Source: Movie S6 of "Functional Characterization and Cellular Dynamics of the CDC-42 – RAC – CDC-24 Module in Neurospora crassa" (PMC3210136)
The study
The authors examine two Rho-type GTPases, CDC-42 and RAC, and the guanine nucleotide exchange factor (GEF, a GTPase activator) CDC-24 in the filamentous fungus Neurospora crassa. They use mutants, biochemical assays and live confocal imaging of fluorescently tagged proteins to study how hyphae grow and polarize.

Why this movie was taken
It is one of a set following each tagged protein while side branches form on a hypha. The strain carries CDC-24 with GFP at its N-terminus, expressed from the ccg-1 promoter at the his-3 locus; no drug treatment is mentioned. Green is GFP-CDC-24, brighter where there is more of the protein. Living hyphae were imaged by the inverted agar block method on a laser scanning confocal microscope with a 100x oil objective. There is a single fluorescence panel, with no second dye or phase-contrast channel. The movie has 23 frames; no clock is printed and the frame interval is not given. Scale bar 10 µm.

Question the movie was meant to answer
Where is CDC-24 in the hypha before, during and after a lateral branch forms, and does its distribution change?

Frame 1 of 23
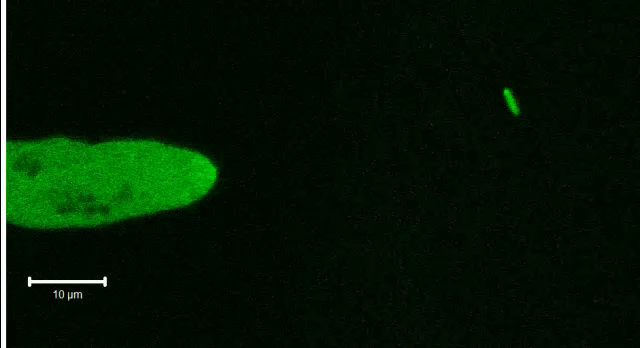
A *Neurospora* hypha extends at its apex, where secretory vesicles deliver membrane and wall material, and it makes a lateral branch by setting up a second such site on its flank. CDC-24 helps choose and sustain these sites: as a GEF it loads the GTPases CDC-42 and RAC with GTP, and their active forms direct actin and exocytosis. The movie asks whether CDC-24 gathers at a branch site before, during or after outgrowth. Because the ccg-1 promoter drives this copy, a larger cytosolic pool than normal is possible.

At the start, a hypha about 11 µm wide ends in a tapered apex, with no side branch on the part in view. GFP-CDC-24 fills its cytoplasm, so much of the GEF is in a soluble pool. The signal rises gradually by about a fifth over the last 3 µm before the tip, without a sharp cortical crescent. That gradient could be weak recruitment, or simply an apex free of organelles that would displace the soluble protein. Darker patches behind the tip exclude the protein and are probably vacuoles or nuclei, which this single channel cannot distinguish.

Well ahead of the apex lies a separate bright rod, about 4 µm by 1 µm. It is probably an unrelated fluorescent particle; a shallow section through another hypha is less likely, and whether it grows should help decide.

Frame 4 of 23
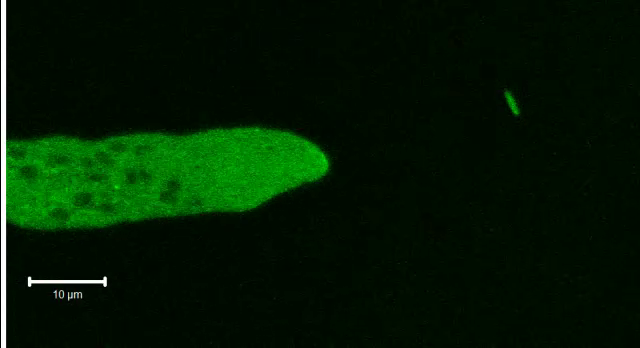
The hypha is elongating steadily by adding surface at its apex, about 5 µm per frame and almost 15 µm in all. The older flank stays put, including a shallow notch far behind the tip, as expected if vesicle fusion and wall expansion are confined to the apex. By this frame the apical dome has become asymmetric, with a narrower tip projecting beyond a shoulder on one flank. Probably the zone of exocytosis has narrowed or shifted sideways, though the shoulder could also precede a branch; none has formed yet.

GFP-CDC-24 still fills the cytoplasm, with only the same shallow apical rise, now about 15%, and no clear enrichment at the shoulder. Rounded bodies excluding it, about 2 µm across, now populate the region behind the tip. Their size and absence from the apical 15–20 µm suit nuclei, which lag behind *Neurospora* apices, but vacuoles remain possible.

The distant rod has not grown, which argues against an advancing tip there.

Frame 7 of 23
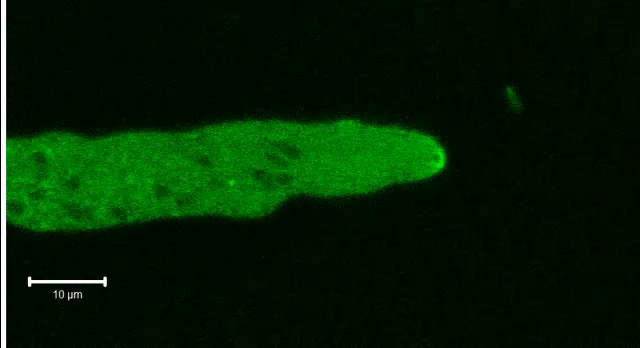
The hypha now concentrates CDC-24 at its growing tip. GFP-CDC-24 forms a bright cortical crescent that appears within one frame and persists as the apex adds another 15 µm, still about 5 µm per frame. Just behind the crescent, a spot about 1 µm wide excludes the protein and travels with the tip. It is probably the Spitzenkörper core, whose dense vesicles leave little room for cytosolic GEF. This arrangement would let CDC-24 activate CDC-42 and RAC at the membrane where vesicles fuse, although GTPase activity is not reported here. A better-centred focal plane could also have helped reveal both features.

The shoulder stays behind as a step in the flank without CDC-24 enrichment, favouring a redirected apex over a branch. On the opposite flank, about 13 µm behind the tip, a small, slightly brighter bulge has appeared, a possible incipient branch.

The excluded bodies keep pace about 20 µm behind the apex, and some are elongated, as expected for nuclei carried forward. The distant rod fades without growing.

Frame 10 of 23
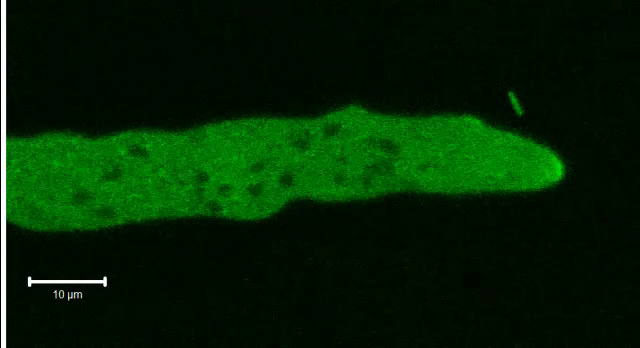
The hypha now shows two possible branch sites behind its main apex, which keeps advancing about 5 µm per frame, and CDC-24 is briefly or newly concentrated at each. The small bulge has stayed at the same place on the wall and risen into a blunt peak about 1.5 µm high, mostly by the frame before this one. The cytoplasm under its wall was about 15–20% brighter than the neighbouring flank at first, but that difference has faded to within background variation as its rise slowed. CDC-24 may therefore have been recruited there and then lost.

The second site lies on the same flank, nearer the tip. In the frame before this one a brighter patch of CDC-24, again about 15% above its surroundings, lay under wall that was still smooth. By this frame the apex has veered away, leaving a low shoulder about 12 µm behind it with the bright patch along its edge. The patch could be GEF left behind by redirected growth, or recruitment ahead of a branch; the contrast is small against the soluble pool, so this is suggestive rather than firm.

At the main tip the CDC-24 crescent persists, but the dark spot is no longer resolved. The rod has sharpened again without growing, so its earlier fading was probably defocus. Because the crescent lasts through this focus change, it is unlikely to be a focal artefact.

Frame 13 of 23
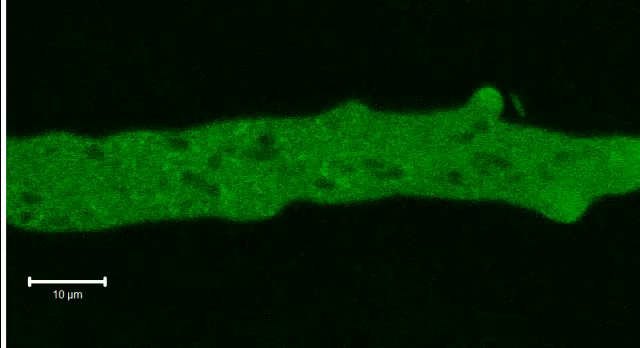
The hypha now makes a lateral branch from the second shoulder, where the brighter patch of CDC-24 lay under the wall. That shoulder has become a rounded bud about 4 µm tall and wide, fixed on the flank as the main apex grows past it, so wall is probably being added locally. Another outgrowth has risen on the opposite flank, near where the apex lay around frame 10. It began as the tip veered away, so some exocytic machinery may have stayed behind at the former tip cortex.

GFP-CDC-24 is concentrated in the bud, about 30% brighter under its wall than in the adjacent flank, and about 20% brighter in the opposite outgrowth. The bud's edge was bright as it emerged; its whole dome is bright now, without a sharp crescent. Less excluded volume could contribute, but enrichment at the site before it rose favours some recruitment. Excluded bodies, probably nuclei, already lie at the bud's base.

The older bulge stays blunt in this plane, without enrichment. In one frame taken at a different focus it stood out as a steep knob about 3 µm high with an excluded body at its base, so it is larger than this plane shows.

The main apex, still advancing about 5 µm per frame, regained its CDC-24 crescent after that defocused frame, then left the field.

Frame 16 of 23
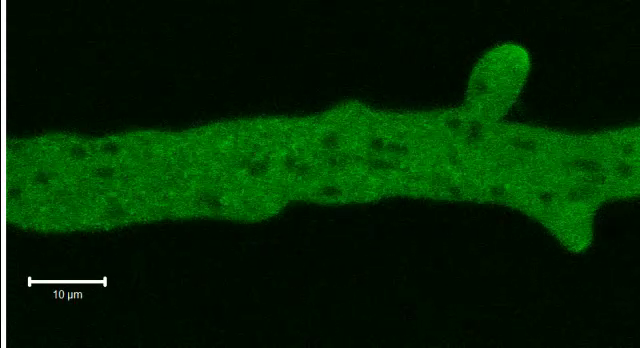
The hypha now sustains a true lateral branch with its own growth axis: the rounded bud has lengthened from about 4 to 10 µm, roughly 2 µm per frame, and tilts toward the parent's direction of travel. Its neck stays fixed while the dome advances, so new wall is probably added mainly at the branch apex. An excluded body, probably a nucleus, now lies inside the branch, suggesting that parental cytoplasm is flowing in.

GFP-CDC-24 has formed a cap over the branch dome since the first frame of this interval, about 30% brighter than the shaft and the parent cytoplasm, and by this frame it sits toward the leading side. It is broader than the main apex's earlier crescent, but its contrast with nearby cytoplasm is similar. Its persistence at the advancing end favours recruitment over reduced excluded volume alone.

The opposite outgrowth has also extended, by about 4 µm and fastest in the last step, into a narrow tip on a broad base. It supports a second branch, although CDC-24 is not yet capped at its tip. The older bulge is unchanged in this plane, so polarity there has probably stalled or never been established.

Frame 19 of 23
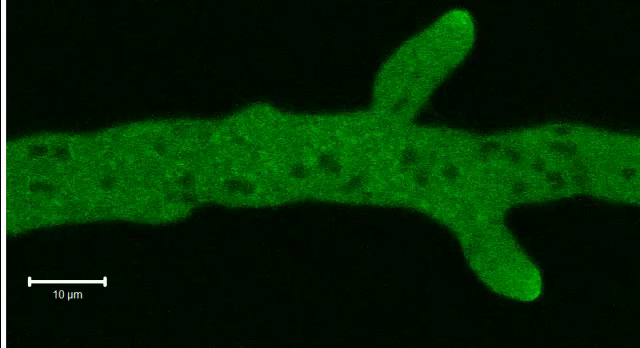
The hypha is now feeding two established lateral branches at once, each a polarised tube with its own apex. The first branch has lengthened from about 10 to 16 µm, still roughly 2 µm per frame, while its dome has tapered modestly, from about 5.5 to 4.7 µm wide at 2 µm behind the tip; exocytosis has probably focused onto a smaller apical area. The opposite outgrowth is now confirmed as a branch. It has gained about 8 µm, slightly faster than the first, and its narrow tip has broadened into a rounded dome. Both lean toward the parent's growth direction.

GFP-CDC-24 now caps the leading edge of both branches. The first has kept the roughly 30% enrichment it had as a shorter bud, so its cap did not wait for the dome to narrow. The second went from no cap to about 25–30% enrichment as it became a tube. This strengthens the case for recruitment and shows that its timing differs between two branches of one hypha. No Spitzenkörper-like dark spot is resolved.

The excluded bodies, probably nuclei, shift position near the first branch's neck and are absent from its apex. The old bulge has not risen further in this plane.

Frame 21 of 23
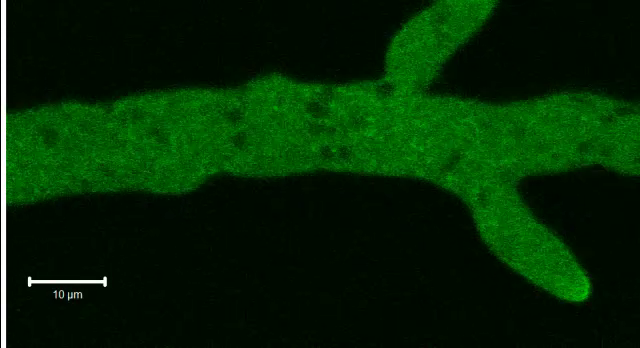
The second branch is extending as a sharply polarised tube. Measured from its fixed crotch, its tip advances about 6 µm over the two frames, roughly 3 µm per frame and still below the main apex's earlier pace. Its shoulders narrow slightly, from about 6 to 5 µm at 4 µm behind the tip, while the tip itself keeps nearly the same curvature, so the area of exocytosis has probably changed little. GFP-CDC-24 keeps its apical cap, now about a third brighter than the parent cytoplasm and drawn into a thin, bright crescent, and remains soluble behind it. A cap that strengthens while growth continues at the same rate suggests that CDC-24 supports apical growth once it is organised, which does not exclude an earlier role.

Excluded bodies, probably nuclei, now occupy the second branch's neck, and one lay farther inside the first branch in the frame before, consistent with parental cytoplasm supplying both.

The first branch's tip has left the field, and the kink it showed just before was a field shift during scanning. The old bulge remains stalled in this plane without a CDC-24 cap.

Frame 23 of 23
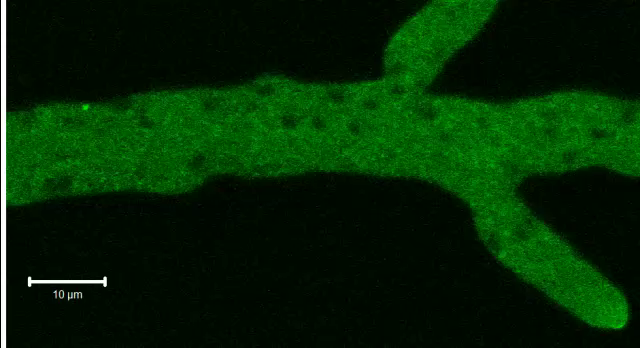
The second branch is now extending as an established hypha, its tip advancing about 3 µm in each of the last two frames while the neck and crotch stay fixed. GFP-CDC-24 keeps its apical cap throughout, still about a third brighter than the parent cytoplasm. The thin crescent inside it dims a little in the last frame, but the dome keeps its shape, about 4 µm wide at 1.5 µm behind the tip. Because growth does not slow, this is probably normal fluctuation or a small focal shift, with polarity maintained.

Excluded bodies, probably nuclei, have moved past the neck into the branch shaft. They lie about 18 µm behind the apex, close to the lag in the main hypha, as expected if they are carried in with parental cytoplasm.

The old bulge never grew out in this plane. Overall, CDC-24 was mostly cytosolic. It was slightly enriched, by about 15%, under the first branch's wall before the bud rose, more strongly as the bud emerged, and then capped both growing branch tips. That fits a role in sustaining tip growth and hints at one in starting it, but the early contrast is weak, the stalled bulge briefly showed it too, and the large soluble pool could hide more.

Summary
A *Neurospora* hypha grows by fusing secretory vesicles at its apex, and it branches by establishing another such site on its flank. CDC-24 supports this by loading CDC-42 and RAC with GTP, although GTPase activity was not reported here. With no clock, times are frame numbers. In frames 1–12 the main apex advanced about 5 µm per frame with CDC-24 mostly cytosolic. A bright apical crescent appeared at frame 5 and recurred until the tip left the field. Three flank sites swelled: a bulge seen from frame 7 stalled in the imaged plane, a shoulder present by frame 10 became a bud by frame 13, and a second outgrowth arose opposite it where the apex had veered away. The last two became tubes by frame 19, growing about 2–3 µm per frame. CDC-24 capped the first from frame 14 and the second from frame 17, and excluded bodies, probably nuclei, entered both. At frame 23 the second branch still grew with its CDC-24 cap.

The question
The movie answers this partly. Before branching, CDC-24 fills the cytoplasm and marks the main apex. It is also about 15% brighter in a patch under the flank at or close to the first branch's site in frames 9–10, while the wall is smooth or only a low shoulder. During emergence (frames 12–13) enrichment under the bud wall reaches about 30%, and the opposite outgrowth about 20%. As the branches elongate, each tip carries a cap about 25–40% above the parent cytoplasm; the first branch's cap stays steady from frame 14 until it leaves the field, and the second's builds from frame 17. Distribution therefore changes, and weak enrichment probably precedes the first outgrowth. This is less certain than the later caps: the early contrast is small, the stalled bulge showed it too, and the second branch showed no cap at its tip until it had become a tube. The companion RAC movie shows a brighter cortical patch on the flank before a bud forms. The ccg-1-driven soluble pool, focus changes and single optical plane mean this movie cannot establish whether CDC-24 selects branch sites.

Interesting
First, both successful outgrowths formed close behind the tip, near places where the apex had veered. Polarity machinery left on the former tip cortex might seed branches, and the early CDC-24 patch fits this. It is tentative, because the sequence is correlative and comes from one hypha. Imaging an exocyst marker with CDC-24 during spontaneous or laser-induced turns would test it.

Second, the bulge was slightly enriched in CDC-24 in frames 7–8, lost that enrichment by frame 9, and stopped rising at about 1.5–2 µm. The successful bud kept and strengthened its enrichment. A branch site may need to hold recruitment above a threshold, or win a competition with neighbouring sites. The cause is a guess, and at another focus in frame 11 the bulge stood about 3 µm high, so growth out of the plane is not excluded. A z-stack with an active-CDC-42/RAC reporter, or local optogenetic recruitment of CDC-24, could test this.

Third, a small spot behind the crescent excluded CDC-24 in frames 5–7 and travelled with the tip. It is probably the Spitzenkörper core, which would place this GEF at the membrane rather than among the vesicles; the polarisome protein BUD-6 is likewise excluded from the Spitzenkörper in *Neurospora* (PMC3265482). Confidence is moderate; FM4-64 or chitin synthase co-imaging would test it.

